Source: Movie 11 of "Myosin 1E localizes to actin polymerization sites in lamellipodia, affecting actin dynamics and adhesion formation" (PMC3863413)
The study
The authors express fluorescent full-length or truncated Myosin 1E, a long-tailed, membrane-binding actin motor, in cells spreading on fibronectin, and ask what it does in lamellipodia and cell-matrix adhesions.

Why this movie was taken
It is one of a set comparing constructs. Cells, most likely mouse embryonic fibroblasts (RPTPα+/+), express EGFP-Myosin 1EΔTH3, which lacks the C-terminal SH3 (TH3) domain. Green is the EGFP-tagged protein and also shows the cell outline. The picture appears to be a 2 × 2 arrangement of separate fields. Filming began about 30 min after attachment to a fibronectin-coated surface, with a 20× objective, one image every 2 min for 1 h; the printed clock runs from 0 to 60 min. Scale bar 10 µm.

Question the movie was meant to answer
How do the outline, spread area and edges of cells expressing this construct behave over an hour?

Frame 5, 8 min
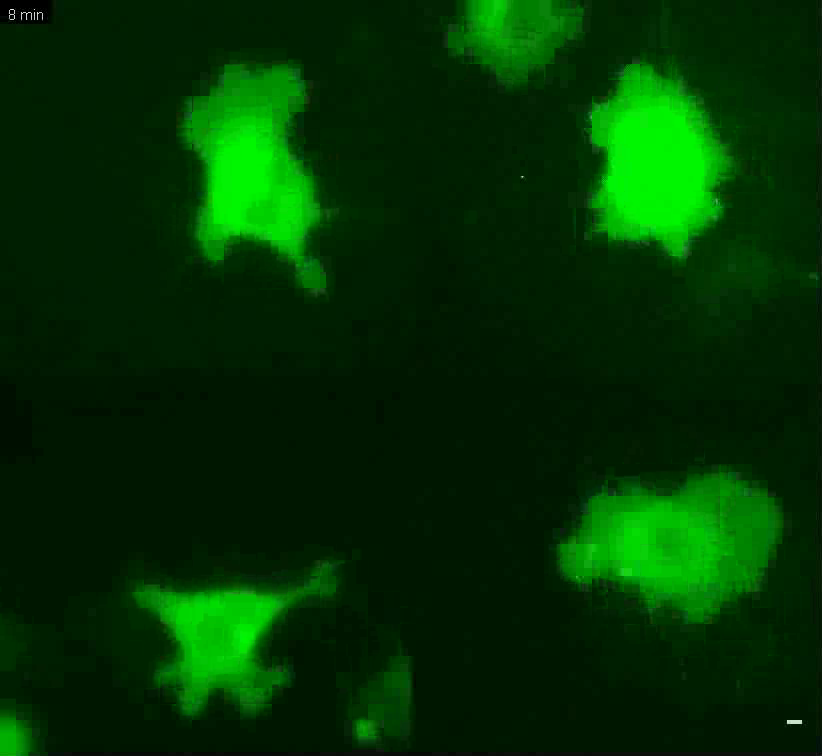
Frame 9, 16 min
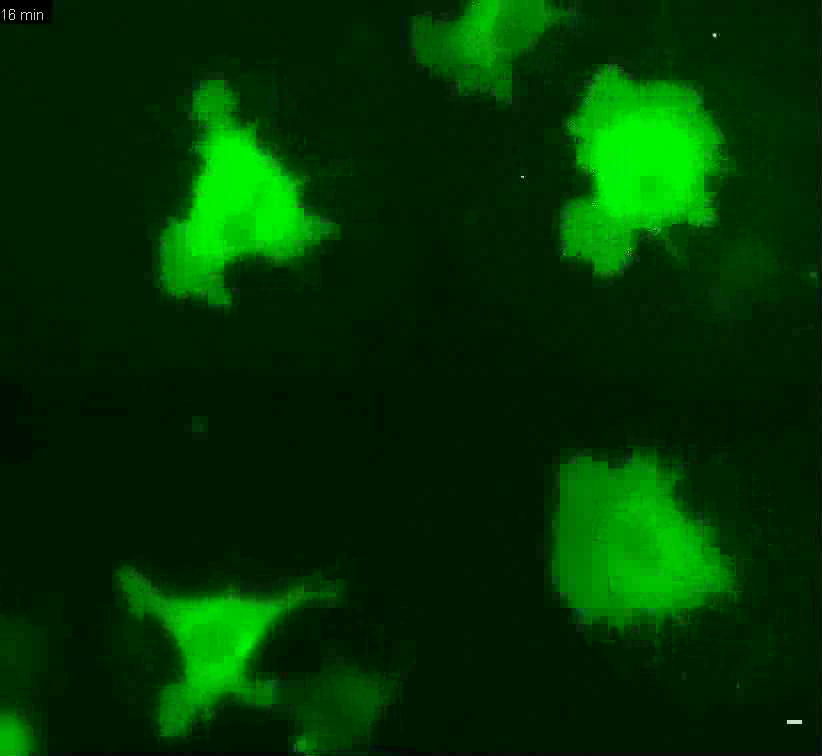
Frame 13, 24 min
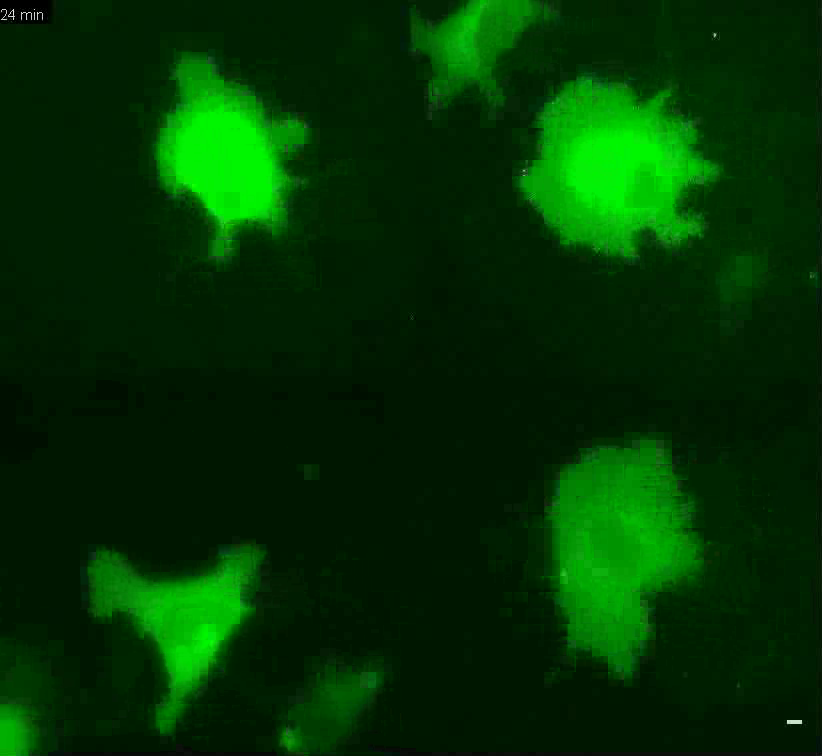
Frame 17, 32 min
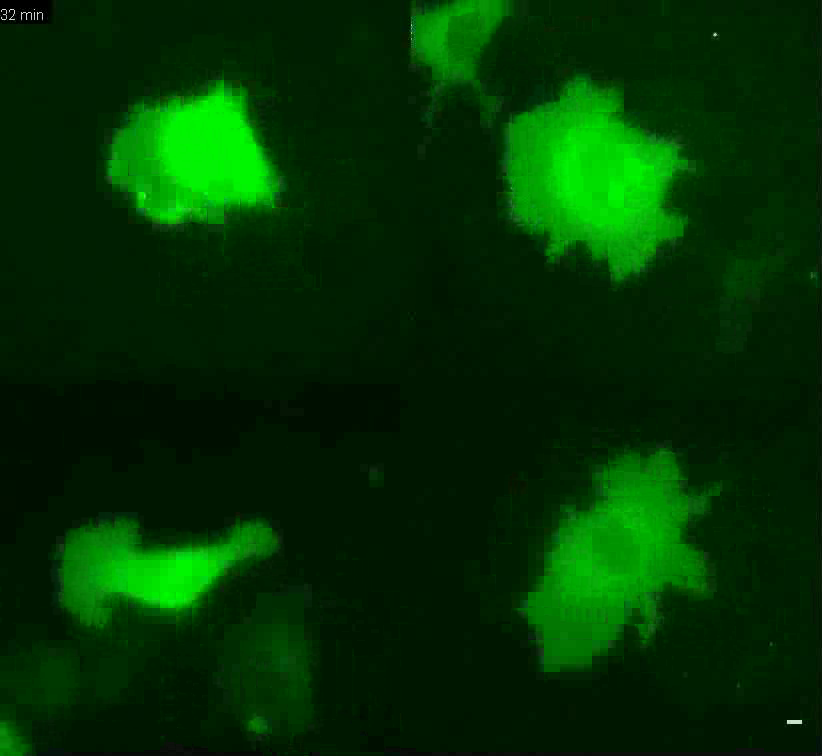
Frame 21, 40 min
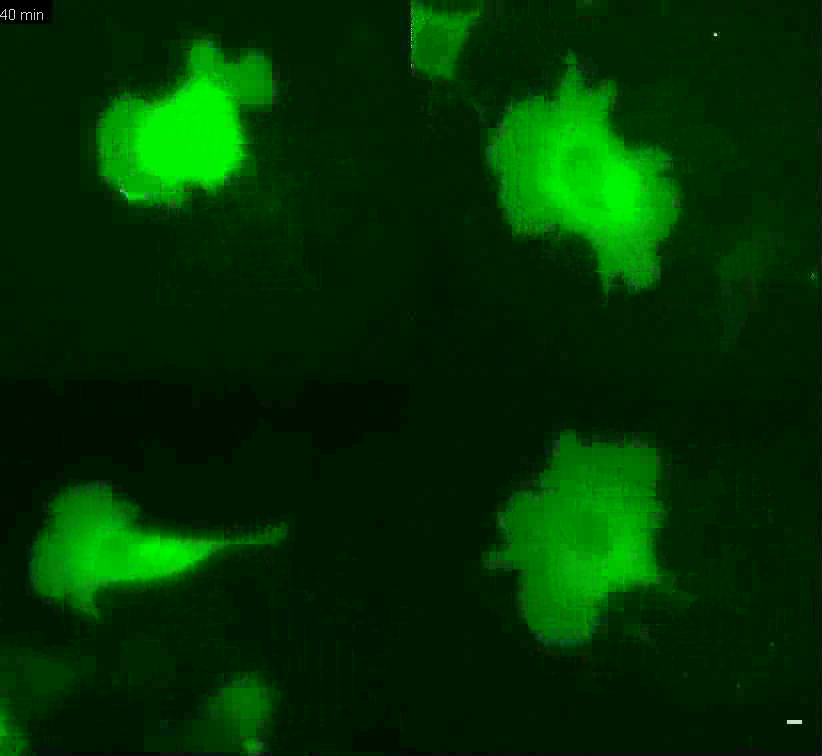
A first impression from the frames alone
The long axis seems to rotate one way, a half-turn about every 10 min. The notes treat this cell's fronts as random resets, but by eye they follow an order. Lobes lie above and below the nucleus near 4, 14, 24, 34, 46 and 54 min. Between these, the outline tends to extend sideways (about 8, 18-20 and 28-30 min) and then diagonally, lower-left to upper-right (about 22, 32, 42-44 and 60 min), before the next upright state. The main sheet often sweeps from above, through the left side, to below (28 to 34 min and 48 to 54 min), and the 42-48 min axis swing has the same counter-clockwise sense. This would suggest paired protrusions that travel around the edge, or restart beside the previous site, with a refractory period setting the rhythm. Lateral actin waves are known in other cells; a regular two-lobed rotation alongside Myosin 1EΔTH3 would be new to this background. I judged the axis by eye. It is poorly defined when the cell is rounded or three-lobed (about 6, 26, 36-38 and 52 min), and 2-min sampling could hide jumps or the opposite sense.

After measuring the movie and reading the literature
One cell's two-lobed outline rotates every ten minutes
In one of four filmed fibroblasts expressing a truncated Myosin 1E, the lobes do not come and go at random: the long axis of the outline steps mostly counter-clockwise and returns to the same orientation about every 10 minutes, with a break near 40 minutes and an untested cause.

The limits come first. This is 1 of 4 cells expressing the construct; its one-way sense is not significant against an achiral oscillator tuned to the cell (12-17% of runs match it); and 2-min frames cannot separate a travelling lobe from one restarting beside the last.

Within those limits the first reader saw something real. The lower-right fibroblast keeps almost the same area, yet its outline never settles. Its second-moment long axis steps counter-clockwise 24 times in 30, with the same count at three thresholds. Five steps are too large to have a safe sense; without them the count is 21 to 4. From 4 to 38 min every safe step, 15 of 15, is counter-clockwise. The two-fold shape mode has one dominant frequency, a half-turn per 10.3 min, and the two parts of the movie fit 10.8 and 9.8 min. A fixed point on the edge reverses after 4 min and repeats at 10 min, while the pattern shifts about 25 degrees counter-clockwise in 2 min. Synthetic rotating and standing patterns show that the test can tell them apart.

Several results go the other way. The order breaks at 38-44 min, and the reader's 46-min upright state is diagonal. Among the most elongated frames only 6 of 10 steps are counter-clockwise. The edge-only chirality test gives p=0.11. The upper-right neighbour leans the same way without significance, and two others show nothing. None of 13 cells in three movies of other constructs rotates, but their edges hardly move, so they cannot test the construct.

The best reading is a pair of lobes advancing round the edge, smoothly or in steps. A refractory period and any role for Myosin 1E are untested. New adhesions with this construct are short-lived and mobile, which might be why no lobe holds its place.

The authors report fluctuation in 'size and orientation' but plot mean-square radius change, which discards angle. Three Fig. 5C outlines match this cell at frames 2, 12 and 22, nearly two half-turns apart, so the figure would hide the rotation.

The behaviour is of a known kind. Fibroblast edge contractions can travel right round a spreading cell, with a period of seconds, and Dictyostelium outlines rotate within minutes. What is left as new is a slow, two-lobed version in one mammalian fibroblast. It needs filming at 10-15 s with an actin or Rac reporter in many cells.

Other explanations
1. Achiral oscillation of the two-fold shape that ran one way by chance. For: the fitted oscillator gives this much handedness in 12-17% of runs; 6 of 10 elongated steps CCW. Against: 11:0 neighbouring-bin transitions; both parts of the movie fit CCW best. About 28%.
2. Random resets (the earlier notes' reading). Against: shuffle p about 0.001; AR(1) period p<0.0001. About 4%.
3. Standing alternation between perpendicular axes (like the Dictyostelium 'oscillation' pattern). For: 6 two-bin jumps. Against: diagonals visited in order; standing control 0.02 against 0.49. A special case of rival 1, included in its figure.
4. Aliasing, real motion CW by about 150 deg per step. Against: in 28-36 min the same sheet overlaps itself between frames. About 2%.
5. Artefact. Against: second moments ignore translation; three thresholds agree; area steady (23,168-25,547 px); no saturation; other quadrants do not turn with it. About 1%.
6. Rotation caused by ΔTH3 (a question of cause, not an alternative pattern). Cannot tell: 3 of 4 ΔTH3 cells do not clearly rotate; 13 comparison cells have quiet edges (rms 0.8-3.4 px/frame against 16.4), so absence there is uninformative.

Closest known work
NEAREST: PMC2581916 (opened; spreading fibroblasts). Same: edge activity moves laterally and 'in some cases traveled around the entire circumference', losing coherence with time. Differs: small periodic contractions (about 18 s period; 0.38 µm/s) at 1-s sampling. Left as new: a slow two-lobed version with a half-turn near 10 min, in one cell.
PMC2581918 (opened; Dictyostelium). Same: ordered rotation and oscillation of the outline by angle-time correlation, 36-45 deg/min, PI3K-dependent. Differs: amoeba, 2.5-3.5 min period, 10-20 min duration.
PMC7929972 (opened): model of Rac/actin waves and spirals deforming a cell edge; not this case.
PMC3206032 (opened): ventral adhesive actin waves, including primary MEFs, independent of the cell edge.
PMC7380942 (opened): propagating Rho/Rac waves; passages returned show no rotation.
PMC3305346, PMC3080874 (abstract only): Dictyostelium shape waves; membrane waves in MEFs.
Döbereiner 2006, 'Lateral membrane waves...', is cited in PMC2581916 but was not found by search or read.

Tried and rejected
Single-lobe (m=1) rotation: 15/30 steps, p=0.39 (instantaneous centre); 17/30, p=0.48 (smoothed). Three-lobe mode: leans CW, p=0.12-0.15. Rotation in other ΔTH3 cells: upper-left J=0.01, lower-left -0.01, upper-right 0.20 (p=0.22). A shared 10-min clock: edge m=2 peaks at 10.0 min in upper-right and 8.6 min in upper-left, but 10-min self-correlation is only 0.10 and 0.02, and an s13 cell of another construct peaks at 10 min in the opposite sense with 0.15, so a peak alone is not specific. Threshold, saturation and translation artefacts: rejected. Speed in µm: dropped, doubtful scale bar.

